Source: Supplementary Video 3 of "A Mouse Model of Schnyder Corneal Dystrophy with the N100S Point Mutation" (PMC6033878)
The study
The authors use CRISPR/Cas9 to make mice carrying the N100S point mutation in Ubiad1, matching the human N102S mutation found in Schnyder corneal dystrophy, and examine the corneas of wild-type, heterozygous and homozygous animals.

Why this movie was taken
It is one of three representative in vivo confocal scans, one per genotype; this one is the homozygote (Ubiad1 N100S/N100S), 6 months old, in a living, anaesthetised mouse. The instrument is a Heidelberg HRT-II with Rostock Cornea Module. There is no dye or fluorescent marker described for the scan: grey level is light scattered back by the tissue. It is a single panel. Successive frames are a scan in depth, not a time course: the method describes 2 µm steps from the superficial epithelium to the endothelium. The authors place the stroma at 3.20 to 8.72 s of playback. No clock or scale bar is visible in the frames shown.

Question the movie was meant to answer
What does the homozygous mutant cornea look like at each depth, and does it differ from the other genotypes?

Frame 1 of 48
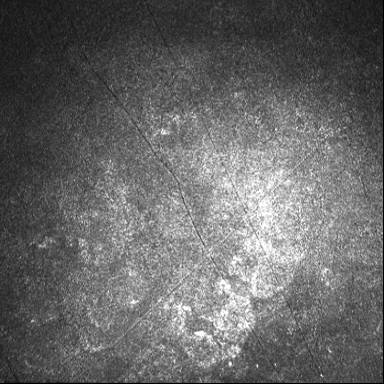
The cornea stays clear because its layers scatter little light: a stratified epithelium renewed from its basal cells, a nerve plexus beneath it, a stroma of ordered collagen tended by keratocytes, and an endothelium that pumps fluid out. UBIAD1 is a membrane prenyltransferase that makes vitamin K2 (MK-4). It also binds HMG-CoA reductase; in a separate N100S knock-in mouse line the mutant protein stays in the ER and shields the reductase from degradation, which favours cholesterol synthesis [PMC6402834]. Human patients accumulate cholesterol and phospholipid mainly in the stroma, causing haze and sometimes crystals, but small round deposits also occur in their epithelium [PMC7125492]. This scan asks whether two N100S copies change the mouse cornea at any depth, so later frames mean deeper tissue in the same eye rather than later time.

The scan opens at the corneal surface, probably grazing the outermost squamous cells and tear film. Grainy, patchy backscatter with scalloped margins fits flat, shedding cells caught unevenly by a plane cutting a curved surface, although no cell borders or nuclei are resolved. The bright patches therefore cannot be read as lipid deposits, and the fine straight lines are more likely contact or surface marks than nerves. Neither the deeper epithelium nor the stroma has been reached.

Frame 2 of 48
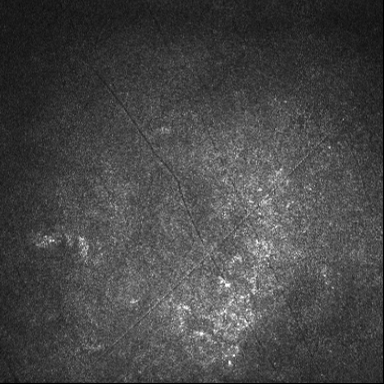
The outermost epithelium is giving way, over much of the field, to tissue or fluid that scatters less light, so the focal plane has probably moved a step through the surface layer. The broad backscatter fades, but small clusters persist in the same places and one patch at the side stands out more clearly. This fits ageing squamous cells or surface mucus that still meet the plane locally. In other work, superficial cells near shedding often scatter more strongly than the wing cells below, whose cytoplasm is more uniform and, in mice, rich in soluble crystallins such as ALDH3A1. Wing cells cannot be identified here, because no borders or nuclei are resolved.

The crossing lines keep their course without branching or beading, which supports surface or contact marks over nerves. The dimming reflects depth or contact, not lipid loss, and says nothing yet about the N100S stroma.

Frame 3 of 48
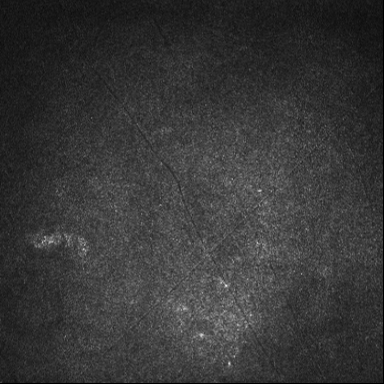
The focal plane now lies mostly in weakly scattering material, probably just beneath the most reflective surface cells, although tear film or coupling gel could look the same. The clustered backscatter has faded into a nearly even grain, leaving a few points and the arc-shaped patch at the side. Because these remnants hold their places, they are probably the same squamous cells or mucus, still meeting the plane where the surface curves or folds. In healthy corneas, wing cells scatter little because tight packing and crystallin-rich cytoplasm keep refractive index even; here that remains a guess, with no borders or nuclei resolved.

I called the lines straight earlier, but one clearly bends. They remain dark and unbeaded, and part of the oblique line has turned from light to dark, which suits a crease or scratch at an interface going through focus better than a nerve, normally bright in this method. Nothing here bears on stromal lipid yet.

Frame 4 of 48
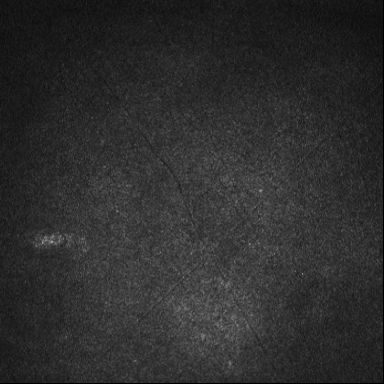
The living tissue still shows no resolvable cells, and the scan may not yet be properly inside the epithelium. The plane is leaving one thin reflecting layer: the clusters soften, the arc-shaped patch shrinks to its more strongly scattering end, and both dark lines break up. Because patches and lines fade together, they probably lie at nearly the same depth, which weakens any reading of the lines as sub-basal nerves, since those nerves run below the basal cells.

The surviving points and lines also keep almost exactly their lateral positions. In a living mouse, breathing and pulse often shift the cornea between frames, so I would loosen my earlier preference for squamous cells or mucus: marks and residue on the contact cap fit as well, although a cornea steadied by contact could also hold still. The even, weak backscatter could be wing cells or coupling gel. It gives no evidence about epithelial health or N100S stromal lipid.

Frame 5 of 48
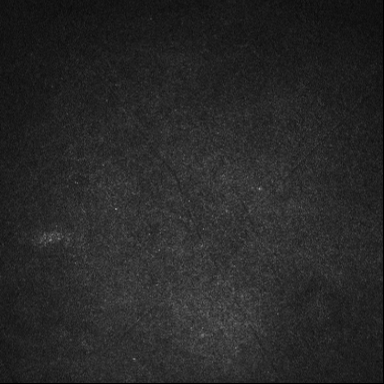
The cornea still shows no resolvable cells, and little has changed: backscatter falls slightly, and the arc-shaped patch at the side fades further, as expected if the plane is still leaving the same thin reflecting layer. The oblique line has faded nearer the centre while segments farther out at both ends are now easier to follow. A plane descending through a dome-shaped interface would meet it progressively farther from the apex, so this leans modestly toward a curved contact surface, probably corneal epithelium or the film pressed against it, although optical field curvature could do the same.

A few sharp points persist and others stand out more clearly between them. They could be small scatterers in superficial cells, mucus or gel, and none has a nucleus or border around it. They are not the needle-shaped crystals of the human stroma. Shallowness alone does not exclude lipid, because human Schnyder eyes can also carry small round epithelial deposits [PMC7125492], but so few points this close to the surface are no evidence of it. The N100S stroma remains untested.

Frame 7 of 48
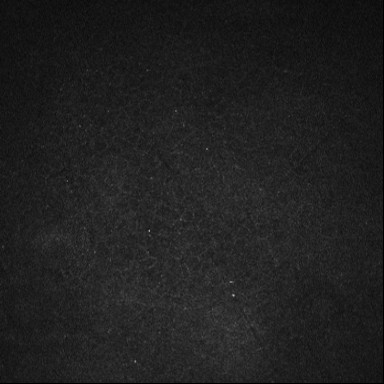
The scan is probably now entering the living epithelium, where flat neighbouring cells scatter weakly inside and slightly more at their borders. The even grain gives way in places to faint curved threads, a few closing into small rings around darker interiors, which fits wing or basal cell outlines. They are close to the noise, no nuclei show, and the layer cannot be assigned; fine nerve branches are less likely without long, continuous, beaded courses.

The old surface layer is nearly gone: the lateral patch is a dim haze and only short pieces of the dark lines remain. Sharp points, by contrast, turn over with depth. Some vanish after one step, others appear or brighten, and a few persist across steps, so small scatterers lie at several levels rather than all on one contact face. Inside epithelium they could be granules, cell debris or bright spots on membranes; backscatter alone cannot identify lipid. Nothing yet separates this N100S homozygote from a normal cornea.

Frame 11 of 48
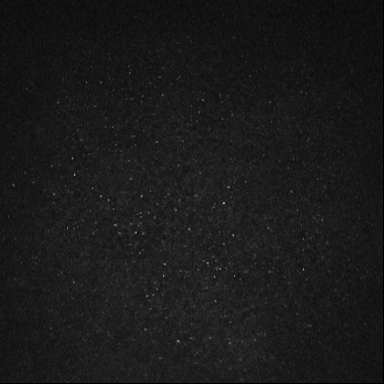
The scan has probably moved down within the living epithelium, from a layer where membranes scatter most to one dominated by small point scatterers. The cell outlines briefly strengthen into a fine net with more closed rings, supporting the earlier reading of tightly joined epithelial cells, then sink back into the grain. As the net fades, sharp dots multiply from about 30 to about 165 across the field, scattered singly and in loose groups. Most last only a step or two while others replace them, so they occupy many levels.

This is where the homozygote parts from the companion wild-type scan. There the epithelium passes through the same cell-outline level, but below it and above the nerves only a handful of such dots appear per frame. The heterozygote's scan also has few at this level, although its grain would hide some. One eye per genotype cannot give a rate.

Lipid is possible: the published study reports hyper-reflective dot-like deposits in the anterior cornea of N100S mice, and human Schnyder eyes show small round deposits among wing cells [PMC7125492]. Altered mitochondria, also reported in these corneas [PMC6402834], or granules could look the same. Nerve endings cut end-on run up through normal mouse epithelium too [PMC5949876], so they do not easily explain why wild type lacks the dots. Keratocytes and stroma are not yet visible.

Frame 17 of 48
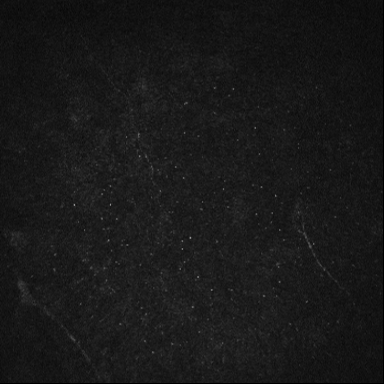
The focal plane has probably passed down through the basal epithelial cells to the sub-basal nerve plexus, where trigeminal sensory axons run along the basal lamina before sending endings up between cells. The dots first peak, at about 190 across the field, two steps below the last note, then stay numerous, and more than two thirds remain as the nerves come into focus. They therefore fill the deep epithelium down to the level of the axons. The companion wild-type scan shows beaded axons at this level but few dots among or above them.

Long, gently curved, partly beaded fibres emerge among the dots. One comes into focus peripherally, then sharpens nearer the centre as its outer part fades. It is therefore being sectioned obliquely, not growing. Two other fibres strengthen and end in hazy, swollen bodies. Such bulbs can mark where stromal nerves pierce into the epithelium; in mice, round dendritic cells also wrap nerve branch points there [PMC5090364], so either or both are possible. A small, short-armed body that comes and goes nearby could also be an immune cell.

No dot can be traced to a fibre, so nerve endings remain unproved. Patchy haze, in places already gathered into faint rounded patches, now appears between the nerves, possibly the basal lamina or first anterior stroma. It is too weak and patchy to call lipid.

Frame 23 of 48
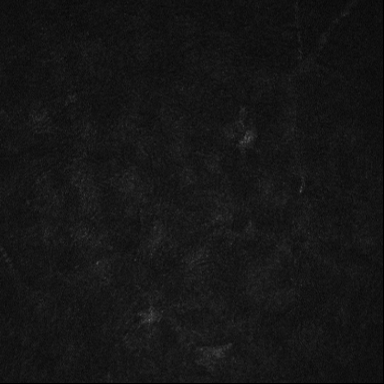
The plane has probably crossed the basal lamina into the anterior stroma, a thin cell-bearing layer. The dots nearly vanish within two steps, which ties them to the epithelium rather than to the stroma. A scattered set of irregular, mottled bodies replaces them. These sharpen separately, most persist for only a few steps, then give way to others while the first fade. They are probably keratocytes, which maintain the collagen, although their sparseness and broad, blotchy form would also suit resident immune cells. No nuclei or long processes are resolved, and their blotchy scatter is not specific for lipid; neither sharp crystals nor continuous haze is seen. The companion wild-type scan has similar mottled bodies just below its nerves, so their presence alone does not mark the mutant.

One sub-basal fibre drops out along its length, but the short bright piece at its swollen end stays in focus at every step, drifting only slightly sideways. By the last steps a faint deeper line runs down to that piece and joins a second faint line away from it. This is what a nerve turning steeply from stroma to epithelium should look like. It strengthens the earlier reading of an entry site, although a dendritic cell around the nerve could contribute to the short piece.

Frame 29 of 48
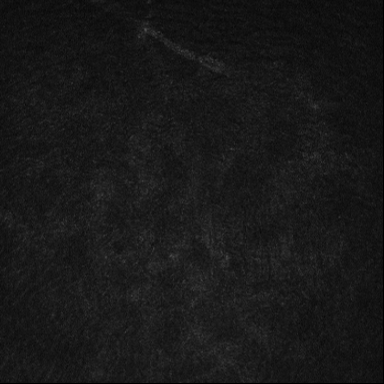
The plane is now in the anterior stroma, where a nerve trunk, probably axons bundled with Schwann cells, divides into thinner branches that feed the sub-basal plexus. A fork strengthens first, joining an oblique branch to a thin one whose bright tip ends at the short piece beneath the swollen fibre end. A broader, mottled trunk then comes into focus from the fork outward and lingers at its far end after the fork fades. The trunk therefore rises obliquely to the fork, and trunk, fork, thin branch and sub-basal fibre can be followed as one path. In mice, stromal nerves turn about 90° to cross the basement membrane and turn again beneath the epithelium [PMC5090364], which fits; the membrane itself is not seen. A fainter beaded thread carries on past the bright tip for a few steps, so a twig probably also stays in the stroma.

Elsewhere, a thick, twisted body with a looped end lasts about three steps. It may be an immune cell, a keratocyte or a tortuous nerve segment; a faint beaded thread passes near its upper end in its last step, but no clear join is seen. The earlier mottled bodies give way to diffuse, uneven scatter, probably from collagen and out-of-focus keratocytes. The last step displaces the tissue about 15 µm sideways, if the field is 400 µm, and most structures change at once, so eye movement probably also shifted the depth. No needle-like crystals or dense haze appear in this N100S stroma.

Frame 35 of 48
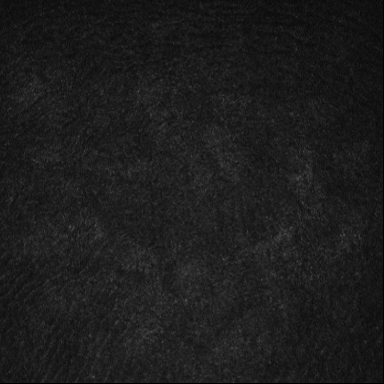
The plane has probably gone deeper into the stroma, where flat keratocytes lie between collagen lamellae and maintain them. The nerve trunk drops out first, its far segment last, as expected if it lies above this level. A compact, mottled body then sharpens, peaks and fades over about three steps, while a smaller peripheral one follows a similar course. Both could be keratocytes or resident immune cells, since no nuclei are resolved. Short, kinked threads near the central body may be keratocyte processes or fine nerve twigs. As that body fades, other faint mottled patches come into focus nearer the nerve, so the cells lie at staggered depths.

The central body loses most of its signal in a single step and the peripheral one over two, and broad, faint patches plus a short oblique band replace them. The band could be a deeper nerve segment or an elongated cell. The last two frames barely differ, so the depth may have changed little between them.

Fine parallel ripples emerge at this level and keep their place, so they suit contact-induced folds or an optical pattern better than one collagen lamella. The stroma remains dark between cells, without crystals or dense haze, although subtle lipid would escape this contrast.

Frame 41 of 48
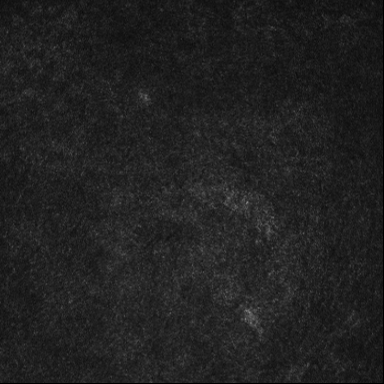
The scan has probably moved deeper through the stroma, from a nearly featureless zone to another level holding sparse keratocytes, the flat cells that maintain the collagen. The oblique band noted earlier drops out within one step, so it lay in a thin level. Weak, uneven scatter then gathers centrally, and out of it a mottled body sharpens, peaks and spreads into a longer arc with a dimmer core. A second compact body comes into focus below it, and a third, smaller one only in the last step. Their separate timing fits cells at slightly different depths between lamellae. Resident macrophages remain possible, and the arc may be two neighbouring cells or a tortuous nerve piece.

The ripples fade as these bodies appear, so I would drop a fixed optical pattern and favour depth-limited folds or strained lamellae. The central haze is faint and rises and falls with depth, so it cannot be called lipid; no crystals or endothelial mosaic appear in this homozygote yet.

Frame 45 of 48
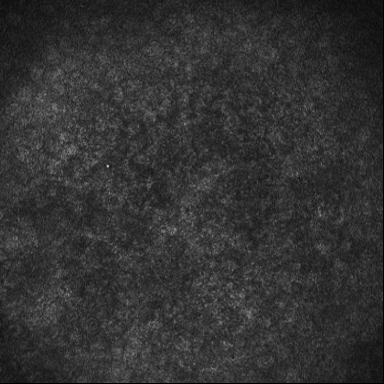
The plane is probably leaving the posterior stroma and meeting Descemet's membrane and the endothelium, the single cell layer that pumps fluid out and keeps the collagen thin and clear. The arc and lower body fade within two steps. The small upper body peaks, then blurs away, as expected for thin keratocytes, or possibly macrophages, lying between lamellae. Backscatter then rises, first toward one side and most sharply in the last step, across nearly the whole field. Small rounded patches with darker gaps emerge, about the size expected of mouse endothelial cells if this is the usual 400 µm field, but no continuous hexagonal borders are resolved. The dark corners suit a curved layer met centrally first, though illumination fall-off could look the same.

Because this brightening comes abruptly with depth, I favour a cell layer over lipid haze, but deep stromal haze remains possible. One sharp point strengthens over three steps; a lone scatterer could be a deposit, debris or an organelle, and is not evidence of Schnyder crystals.

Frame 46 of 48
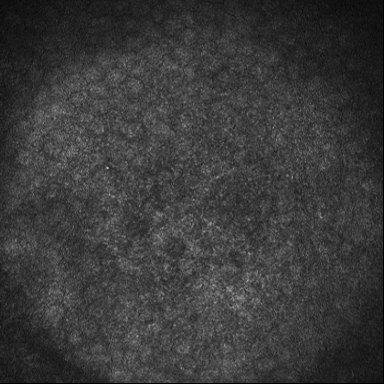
The endothelium, or its boundary with Descemet's membrane, now probably fills more of the focal plane. This layer keeps the collagen thin and clear by pumping fluid out of the stroma. Backscatter becomes more even across a broad central disc, and its rounded patches stay packed side by side. Faint dark threads between some patches could be cell borders, but none forms a closed mosaic, so cell density and shape cannot be judged. A few darker, roughly cell-sized spots nearer the centre are not reliable signs of lost or diseased cells.

The disc gains a sharper edge but draws inward at several margins. A plane descending through a simple dome should push this edge outward, so local flattening by contact, tilt or slight eye movement probably contributes. The lone sharp point dims in one step while barely shifting, which suits a small, thin scatterer. Diffuse deep haze remains possible, and no crystal is resolved.

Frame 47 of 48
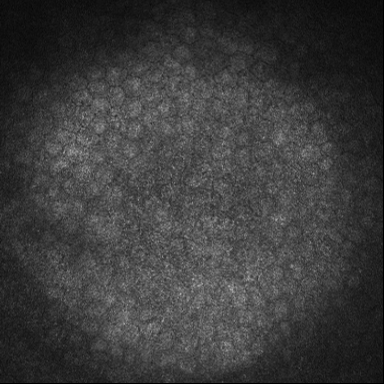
The corneal endothelium is now the most likely source of this signal: a packed sheet of cells that limits fluid entry from the anterior chamber and pumps fluid back out of the stroma. Toward the disc's margin, rounded-to-polygonal bodies of similar size now sharpen, separated by thin dark borders, as endothelial cells usually appear by this method. This weakens the deep-haze alternative I kept open. Nearer the centre, borders remain broken, so cell density and shape still cannot be judged across the sheet.

The disc contracts again while its rim resolves cells best. If the plane is still descending, the centre probably lies slightly deeper, as if contact had pressed the cornea inward, and the dark surround may already be aqueous humour; tilt or eye movement could mimic this. The lone sharp point is gone, and the earlier dark spots no longer stand out, arguing against fixed gaps. No obvious endothelial defect or crystal appears in this homozygote, although pump function cannot be read from backscatter.

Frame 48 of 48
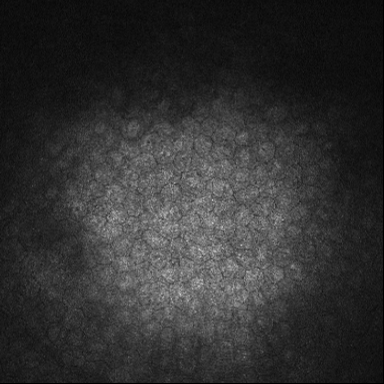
The corneal endothelium is now clearly the layer in focus: tightly apposed cells form the barrier and pump that keep the stroma thin and clear. Near the centre, where borders were broken one step ago, thin dark lines now enclose many rounded-to-polygonal cells of broadly similar size, spaced about 22 µm centre to centre if the field is 400 µm. The companion wild-type scan ends on a mosaic of about the same spacing. The earlier broken borders were therefore probably a matter of focus, not damaged junctions.

The bright region draws inward as its centre sharpens, supporting a centre pressed deeper by contact; the other two genotypes' scans end the same way, so this is not a mutant shape. It retreats unevenly, so tilt or eye movement probably adds to this. Part of the dark surround may be aqueous humour, but faint cells persist in places.

A few bright points lie among the cells and cannot be identified as lipid. No obvious gap or crystal appears, although incomplete borders prevent a fair cell count. Across this homozygote's scan, the epithelial dots are the one clear difference from the wild-type scan at comparable depth. With one eye per genotype, that is a lead rather than a measured effect.

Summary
The cornea stays clear because its epithelium, collagen stroma and fluid-pumping endothelium scatter little light. This scan samples those layers in one living homozygote, so changes mean depth, not development. Frames 1–5 show a surface or contact layer. Epithelial cells probably appear by frame 7. Small point scatterers multiply from about 30 in frame 7 to about 190 in frames 12–13, stay numerous to frame 17 and are nearly gone by frame 19. Long, partly beaded fibres of the sub-basal nerve plexus come into focus among them from frame 14 to frame 18. Frames 18–29 cross into anterior stroma, with sparse, mottled bodies, probably keratocytes or immune cells, and a nerve trunk that forks below the plexus. Frames 30–44 show mostly dark stroma with further isolated bodies. Backscatter rises clearly in frames 44–45, and endothelial borders sharpen through frames 47–48. No clock is shown; at an assumed 0.2 s per frame, the authors' stroma (3.20–8.72 s) begins near frame 17 and ends near frame 45, which fits this anatomy. What UBIAD1 N100S does to cholesterol handling is known from other work [PMC6402834] and is not visible here.

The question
Largely for the first part, only suggestively for the second. The movie shows this homozygous cornea at each depth: weakly scattering epithelium with numerous sharp dots (frames 8–17), sub-basal nerves (frames 14–18), a largely dark stroma with scattered cell bodies and a nerve trunk (frames 18–44), and a packed endothelium (frames 45–48). I saw no needle-like crystals, dense haze or obvious endothelial gap.

Beside the companion wild-type scan, one difference stands out: between the cell-outline level and the nerves, wild type shows only a handful of dots per frame against 90–190 here. Nerves, mottled anterior stromal bodies and endothelial cell spacing look broadly alike in those two. The heterozygote's scan also has few epithelial dots, although its grain would hide some, but its stroma holds many more bright bodies, in a mesh with rounded dark gaps. A simple gene-dose series is therefore not evident. There is one eye per genotype, gain and position may differ, and grey level cannot identify lipid. A clear stroma at 6 months is not surprising: in another N100S line, homozygotes lacked significant opacity at 8–12 weeks, and 46% had signs of it at 50 weeks [PMC6402834].

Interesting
1. The dots fill the deep epithelium and stop where the plane leaves it (frames 8–19), about 20 µm of depth at the nominal 2 µm step. Single dots mostly last a step or two. I am confident of this distribution and of the contrast with the wild-type scan, not of the cause. Small round epithelial deposits occur in human Schnyder eyes [PMC7125492], but altered mitochondria or granules could look the same. Normal endings are less likely, since wild type lacks the dots. Counts in more animals, then lipid, mitochondrial and β-III tubulin staining of the same corneas, would separate these.

2. A stromal nerve can be followed from trunk to fork to thin branch to a sub-basal fibre's swollen end (frames 16–29), with a short bright piece linking them at every step. This is good evidence for a nerve entry site, although the basement membrane is not seen. Round dendritic cells sit at such points in mice [PMC5090364], so CD11c with β-III tubulin staining would show whether one forms the swelling. Nerve density and touch sensitivity could then be compared across genotypes.

3. The endothelium keeps closely packed cells of broadly similar size, about 22 µm apart, close to the wild-type scan (frames 47–48), yet cell brightness varies and bright points lie among them. This suggests a preserved barrier, perhaps with varied cell contents; focus or surface tilt may explain the variation. Confidence is moderate for packing, low for contents. ZO-1 staining, lipid staining and corneal thickness measurements would test structure, contents and pump function.

